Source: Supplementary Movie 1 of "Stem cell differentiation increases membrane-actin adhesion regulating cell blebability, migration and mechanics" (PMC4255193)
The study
The authors use micropipette aspiration to compare undifferentiated human bone marrow mesenchymal stem cells (hMSCs) with the same cells after 7 days of TGF-β3 chondrogenic differentiation, asking about cell mechanics and how the membrane is held to the underlying actin cortex.

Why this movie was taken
It is one of five example movies of cells under a step suction pressure of 7.7 cm water (0.755 kPa). A trypsin-detached single cell in suspension is held at room temperature at the mouth of a glass micropipette (inner diameter about 7-8 µm, coated to reduce friction). Brightfield, 63x objective, single panel, no fluorescent marker. The caption does not say whether this cell is an hMSC or a differentiated cell. The methods give one image every 2 s over 180 s; the file has 93 frames, with no printed clock or scale bar, so exact frame times are unsure.

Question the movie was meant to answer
How does the part of the cell inside the pipette, including its leading edge, behave over time under a constant suction pressure?

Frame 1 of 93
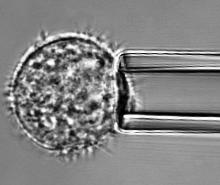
The cell is a mesenchymal stem cell, or its chondrogenic derivative, that has rounded up after trypsin cut its attachments. Beneath its plasma membrane lies the actin cortex, a thin actomyosin meshwork that carries most of the surface tension. Linkers, such as ERM proteins in other cells, pin the membrane to this cortex. The suction step pulls on both layers: if the linkers hold, membrane and cortex should creep inward together as one viscoelastic body, whereas if they fail, the membrane should peel off and balloon ahead as a bleb.

The cell is now held at the mouth with its body still nearly spherical, roughly 20 µm across if scaled to the pipette bore. Only a shallow cap has entered, shorter than the bore's radius. The frame does not show whether the full load is on yet; in a later study from the same laboratory, a cell was first held at a light 50 Pa before the step (PMC4769141). Fine spikes and tufts cover the free surface and also fringe the cap; they are probably microvilli or retraction fibres, folded membrane that could be drawn on as the surface expands. Granules and vesicles crowd the body, with no clear nuclear outline. The cap shows no distinct granule-free blister, so nothing yet indicates detachment, though brightfield cannot show the cortex itself and the dark band at the mouth hides some detail.

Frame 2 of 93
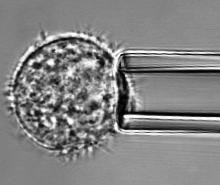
The cell has not visibly moved into the pipette over this interval, probably about 2 s. The cap keeps its depth and fringed outline, and the granules in the body keep almost the same arrangement, so cytoplasm is not yet streaming toward the mouth. The surface spikes also stay rooted in the same places, with only slight flicker at their tips, which suggests that no large stretch of membrane is being drawn in or sliding over the cortex.

In other work, suspended mesenchymal stem cells jump inward within about a second of a pressure step and then creep (PMC2500016). The stillness here therefore probably means that the cell is only being held by a small seating pressure before the step, although a cortex that balances the load for a moment would look the same.

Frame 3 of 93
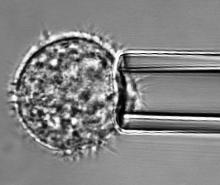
The cell has now begun to yield to suction: the cap has crept roughly 1 µm deeper, scaled to the bore, while the rear surface has moved about half as far toward the mouth. Granules throughout the body shift forward by a similar amount and mostly keep their neighbours, so the cytoplasm is moving as a coherent gel rather than jetting in through a local weak point. So small a cap could be filled with almost no shrinkage of the sphere, so the rear's advance probably means that the whole cell is being pulled harder against the rim.

This onset favours the idea that frame 2 showed a cell under light seating pressure, although a delayed yield of the cortex remains possible. The cap is still textured and fringed, and fine filaments now reach ahead of it into the bore. They are probably microvilli or retraction fibres, suggesting that membrane folds at the front have not been fully smoothed out. No clear blister is visible, which fits membrane and cortex advancing together but does not prove it.

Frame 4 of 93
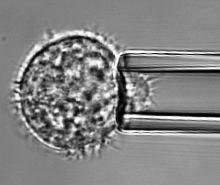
The cell is yielding much faster. Its leading edge advances nearly 2 µm (scaled to the bore), more than over the last interval, and the shallow cap becomes a blunt projection already longer than the bore's radius. Curvature at the tip, and so the resistance from surface tension, peaks near a hemisphere. Having reached or passed that point, the cell probably cannot hold this load by tension alone, leaving cortical and cytoplasmic viscoelasticity to slow its entry.

The rear and most traceable granules move toward the mouth by only about 0.5-0.6 µm, roughly a third of the tip's advance. The body still travels largely as one gel, but most of the gain now comes from the front stretching ahead of it. Granular material fills much of the projection, and spikes still radiate from its front. If these are microvilli or retraction fibres with actin cores, the front membrane probably remains tied to actin. A finer-textured patch lies just behind the tip, but without a smooth, clear blister it is not evidence of detachment. This rapid entry further supports a pressure step near frame 3.

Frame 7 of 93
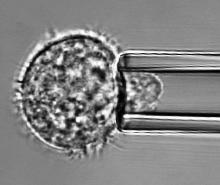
The front of the cell is now stretching well ahead of the body, and its surface has changed character. The tip gains roughly 2.5 µm (scaled to the bore) while the rear gains only about 0.4 µm, so most entry now comes from deformation at the mouth rather than the whole cell being drawn forward. The projection is nearly one bore diameter long, past the hemisphere, as expected if surface tension alone cannot hold the load; its slower final advance fits viscoelastic creep.

By frame 6, one side of the tip bulges out with a smooth, thin rim where spikes had radiated, while the other side keeps some spikes. Suction may be pulling microvillar folds flat, or membrane may be locally peeling from the cortex as an early bleb. This weakens my inference that the whole front remains tied to actin. Granular texture still reaches close behind the rim, leaving no clear empty blister, so detachment remains only a possibility.

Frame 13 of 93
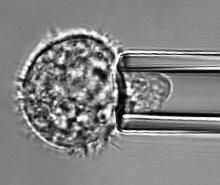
The cell has shifted from rapid entry into slow creep, with nearly all the movement now at its front. Over these six intervals, probably about 12 s, the tip gains roughly 1.7 µm (scaled to the bore), at about 0.3 µm per frame compared with about 0.8 just before. The rear moves only about 0.2 µm. The added projection needs only about 1.5% of cell volume, too little to shrink the body visibly. A cortex and cytoplasm that flow viscously while resisting elastically would slow in this way.

Granules in the rear half of the projection advance less than half as far as the tip, while those close behind the rim nearly keep up, so the projection is stretching rather than sliding in as a plug. The front fills with finer, paler texture, perhaps cytosol and small organelles passing larger ones. The smooth rim now spans more of the tip, though one shoulder stays rough. Membrane unfolding or local peeling could explain this, but fine granularity close behind the rim still argues against a large, empty bleb.

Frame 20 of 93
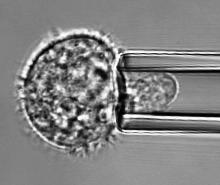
The cell keeps creeping, but more slowly. Its tip gains about 1.1 µm (scaled to the bore) over seven intervals, roughly 0.16 µm per frame, about half the earlier average, and does so smoothly, without a sudden jump. Stretched cortex and cytoplasm are probably taking up more of the load elastically while their remaining flow relaxes slowly; myosin contraction or cortical reinforcement could also slow entry, but neither can be seen here.

The body hardly moves: its granules keep their arrangement and its rear advances by about 0.2 µm, so the advance remains largely confined to the projection, now about 1.4 bore diameters long. There, granules in the rear half move only about half as far as the tip. Because the bore keeps its width, faster cytosol or material outside the focal plane is probably making up the volume at the front. The added length takes only about 1% of the cell's volume, but it needs new surface, perhaps from unfolding membrane.

The front has become a more even, smooth dome as the rough shoulder rounds out. Fine granules follow close behind the rim, so cytoplasm keeps pace with the membrane. A sudden bleb is unlikely, although slow or small-scale peeling remains possible.

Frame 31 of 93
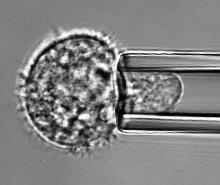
The cell is still creeping, but has slowed again: its tip gains about 0.9 µm (scaled to the bore) over eleven intervals, roughly 0.08 µm per frame, about half the previous average. The advance is gradual, with no jump or retraction, leaving the projection about 1.5 bore diameters long. This successive slowing is what a viscoelastic cortex and cytoplasm would show as elastic resistance takes up the steady load, although active stiffening could look the same. The rear moves forward by about 0.2 µm, so the cell body still acts as a nearly static reservoir.

The body's surface is not unchanged, however. Spikes on one flank outside the pipette shorten and thin out, while those at the rear persist. If they are microvilli or other folds, their membrane may be smoothing out to cover the growing projection, though a slight turn of the body through focus could also hide some.

Behind the smooth rim, a fainter arc now runs with the tip and trails obliquely along one flank. It could be cortex left slightly behind peeling membrane, a membrane fold, or simply an edge fringe. Fine granules still fill the cytoplasm close to it, so no empty bleb has opened, and brightfield cannot separate these possibilities.

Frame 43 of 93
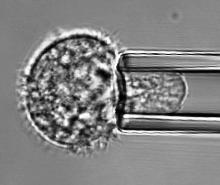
The cell is still being drawn in and still slowing, though more gently: its tip gains about 0.75 µm (scaled to the bore) over twelve intervals, roughly 0.06 µm per frame, about a quarter less than the previous average. The rear advances about 0.2 µm. Elastic resistance has therefore not halted entry, and a fluid-like component probably remains, but the pace has not settled.

The front also becomes blunter as its receding shoulder fills out against the bore, so tip position alone underestimates the cytoplasm entering. A front flatter than a hemisphere is not what uniform surface tension alone predicts in a frictionless bore. Contact with the wall could hold it that way; in the same study's movie of a single bleb, detached membrane ends in a similarly blunt dome, so a stiff cortex is not needed to explain it.

Spikes on the other flank of the body now thin out as well, while many remain at the rear; more surface folds may be unfolding, unless they are leaving focus. A wedge at the mouth lengthens along the pipette, probably organelles or cytoplasm being drawn out by flow, though a surface fold is possible. The faint inner arc keeps pace without a widening gap, and its oblique flank portion fades as the shoulder fills. This weakens the idea that it was cortex left behind, though it does not exclude local detachment.

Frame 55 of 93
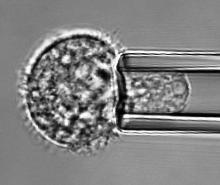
The cell keeps creeping inward under the steady suction, again slightly slower: its leading edge gains about 0.55-0.6 µm (scaled to the bore) over twelve intervals, roughly 0.05 µm per frame, about a fifth to a quarter below the previous average. The stretched cortex and cytoplasm probably carry most of the load elastically while a slow flow continues; gradual cortical strengthening is also possible. In other work, mesenchymal stem cells typically reached an equilibrium length by about 100 s (PMC2500016). Roughly that long after the step, this cell has not. Granules in the rear half of the projection move forward about two-thirds as far as the tip, so cytoplasm is still being drawn along, while the rear of the body moves only about 0.1 µm.

Within the front, a pale, rounded body about 2 µm across becomes clearer close behind the tip. It is probably a vesicle or vacuole shifting or coming into focus, though a small pocket of granule-poor cytosol would look similar. It lies inside granular cytoplasm rather than forming a blister on the surface, so it is not evidence of a bleb. The leading edge remains continuous, with no jump or widening clear gap, so large-scale membrane detachment is still not seen.

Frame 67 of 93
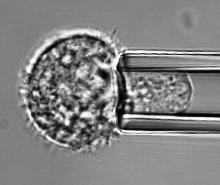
The cell is still creeping under the constant load. Its leading edge gains about 0.5 µm (scaled to the bore) over twelve intervals, only slightly slower than before and without a jump. This persistent flow suggests that cortex and cytoplasm are still yielding viscously, perhaps as actin crosslinks turn over, rather than having reached a purely elastic limit.

Traceable granules in the front third of the projection keep pace with the tip, but those in the rear half move only about two-thirds as far, and paler material appears behind them at the mouth. The visible contents are therefore still spreading apart along the bore. Since the bore does not narrow, cytosol is probably seeping past slower organelles, or faster material lies outside the focal plane. The rear of the body moves only 0.1-0.2 µm.

The pale body behind the tip loses its round outline within about four frames, more like a vesicle leaving focus than a growing pocket. Granules still reach the smooth rim and no clear gap opens, so large-scale membrane detachment remains unseen.

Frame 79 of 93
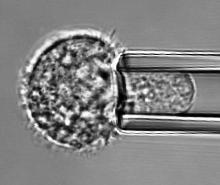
The cell is still creeping at a slow pace: its leading edge gains about 0.4-0.5 µm (scaled to the bore) over twelve intervals, marginally slower than before and without a jump or retraction, while the rear barely moves. The slowing has become so slight that the flow is probably set mainly by viscous yielding, perhaps as cortical actin and its crosslinks turn over. A very slow approach to an elastic plateau would look similar.

Granules behind the tip keep up with it, but those in the rear half of the projection again move only about two-thirds as far, so its contents go on stretching along the bore rather than shifting as one column. Some vesicles there brighten while neighbours fade, probably by small movements through focus.

At one shoulder of the front, a dark oblique band inside the rim becomes clearer. It could be cortex, a membrane fold or an edge fringe, but the space beside it does not open into a clear blister. Granules still follow closely behind the rest of the rim, so large-scale detachment remains unseen.

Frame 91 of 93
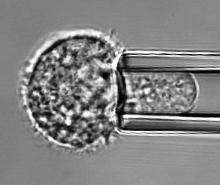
The cell is still creeping inward under the steady suction. Its leading edge gains about 0.45-0.5 µm (scaled to the bore) over twelve intervals, without a jump or retraction, while the rear stays almost still. The projection is now nearly two bore diameters long. The pace matches the previous stretch, which strengthens the case for a slow viscous component, perhaps from turnover of cortical actin and its crosslinks. The entry curve since frame 7 fits a relaxation over about 20 s plus a steady flow of about 0.02 µm per second much better than one elastic approach to a plateau. A second elastic relaxation lasting several minutes would fit just as well.

The granules in the rear half of the projection again advance only about two-thirds as far as the tip, so the visible contents are still being spread along the bore. Small dark specks and paler patches become clearer near the front, probably organelles moving through focus.

The oblique band at the front shoulder fades into the smooth rim, which makes it less likely to be cortex left behind. Cytoplasm still follows within about 1 µm of the edge, so no large bleb is visible; small-scale peeling cannot be excluded.

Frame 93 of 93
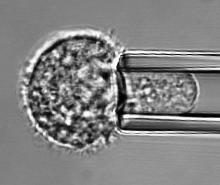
The cell does not visibly change its behaviour over these last two intervals, probably about 4 s. Its leading edge shifts by roughly 0.1 µm at most (scaled to the bore), close to what I can resolve. That fits the slow creep continuing, but is too short a test of whether entry is viscous or approaching an elastic plateau. Granules in the body and projection keep their arrangement, so this interval cannot test how the projection's contents stretch.

The record therefore ends with a projection almost two bore diameters long, reached by rapid entry and then slowing creep. The front has kept a smooth rim with granular cytoplasm close behind it, which fits membrane and cortex advancing together, though small-scale peeling would escape brightfield. The outline now encloses roughly 15-20% more surface than the starting sphere, a rough estimate but far beyond the 2-4% strain that ruptures isolated lipid membranes (PMC8564416). The cell must therefore have drawn on stored membrane. Spikes outside the pipette are shorter and sparser on the flanks than at the start, though many remain at the rear. If they are folds, part of this reserve has probably been spent and part is left, so running out of membrane is an unlikely cause of the slowing.

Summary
A suspended cell resists suction through cortical tension and the viscoelasticity of its cortex and cytoplasm, while linkers hold the membrane to the cortex. At about 2 s per frame, this cell sat nearly still until frame 2 (about 2 s), probably under a light seating pressure; a later study from the same laboratory used 50 Pa before the step (PMC4769141). From frame 3 (about 4 s) the whole cell was pulled against the mouth, and its front reached or passed the hemisphere by frame 4 (about 6 s). Entry then became creep largely confined to the projection, falling from about 0.3 µm per frame (frames 7-13) to 0.08 (20-31), 0.05 (43-55) and just under 0.04 (67-91). The projection ended nearly two bore diameters long, with the tip still moving. Spikes at the front gave way to a smooth rim between frames 6 and 20, with granular cytoplasm close behind. Elastic load-bearing plus slow viscous flow, perhaps helped by actin turnover, would explain this, but brightfield shows neither cortex nor linkers.

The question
Under steady suction, the aspirated part enters quickly, then creeps ever more slowly without stopping. In other work mesenchymal stem cells typically reached equilibrium by about 100 s, although about a third lengthened again later (PMC2500016). The leading edge advances as one continuous front: spiky at frame 4, then a smooth, blunt dome, with no jump, retraction or large clear bleb. Granular cytoplasm follows within about 1 µm of the rim throughout, whereas in the study's movie of a single bleb the space behind the membrane is empty for many micrometres. The authors' caption likewise describes smooth entry without membrane-cortex detachment. The faint inner arcs (frames 31 and 79) remain ambiguous, and small-scale peeling would be missed. The movie cannot separate very slow elastic relaxation from viscous flow, or identify the cell: about 85% of control stem cells blebbed in a similar later test (PMC4769141), so a non-blebbing cell could still be undifferentiated.

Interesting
1. Spikes vanish from the aspirated front first, then shorten and thin on the flanks of the outer body between about frames 13 and 43, while many persist at the rear. The outline gains roughly 15-20% in surface, more than a lipid bilayer can stretch, so folds from beyond the front may supply membrane. The loss is clear at the front and fairly clear on the flanks, where a turn through focus could contribute. Membrane and F-actin dyes imaged during aspiration, with ezrin inhibition, would test it.

2. Granules in the rear half of the projection advance only about half to two-thirds as far as the tip, while those near the front keep up. In a bore of constant width, this suggests that cytosol and small organelles pass a slower network, or that faster material lies out of focus. The unequal movement is clear; the cause is a guess. Confocal tracking of mitochondria, vesicles and a cytosolic dye would test it.

3. The front becomes blunter than a hemisphere by frame 43, although uniform tension would favour a rounded cap. The detached membrane in the bleb movie is similarly blunt, so wall contact is a likelier cause than a stiff cortex. Different pipette coatings, and latrunculin or blebbistatin treatment, would separate these.

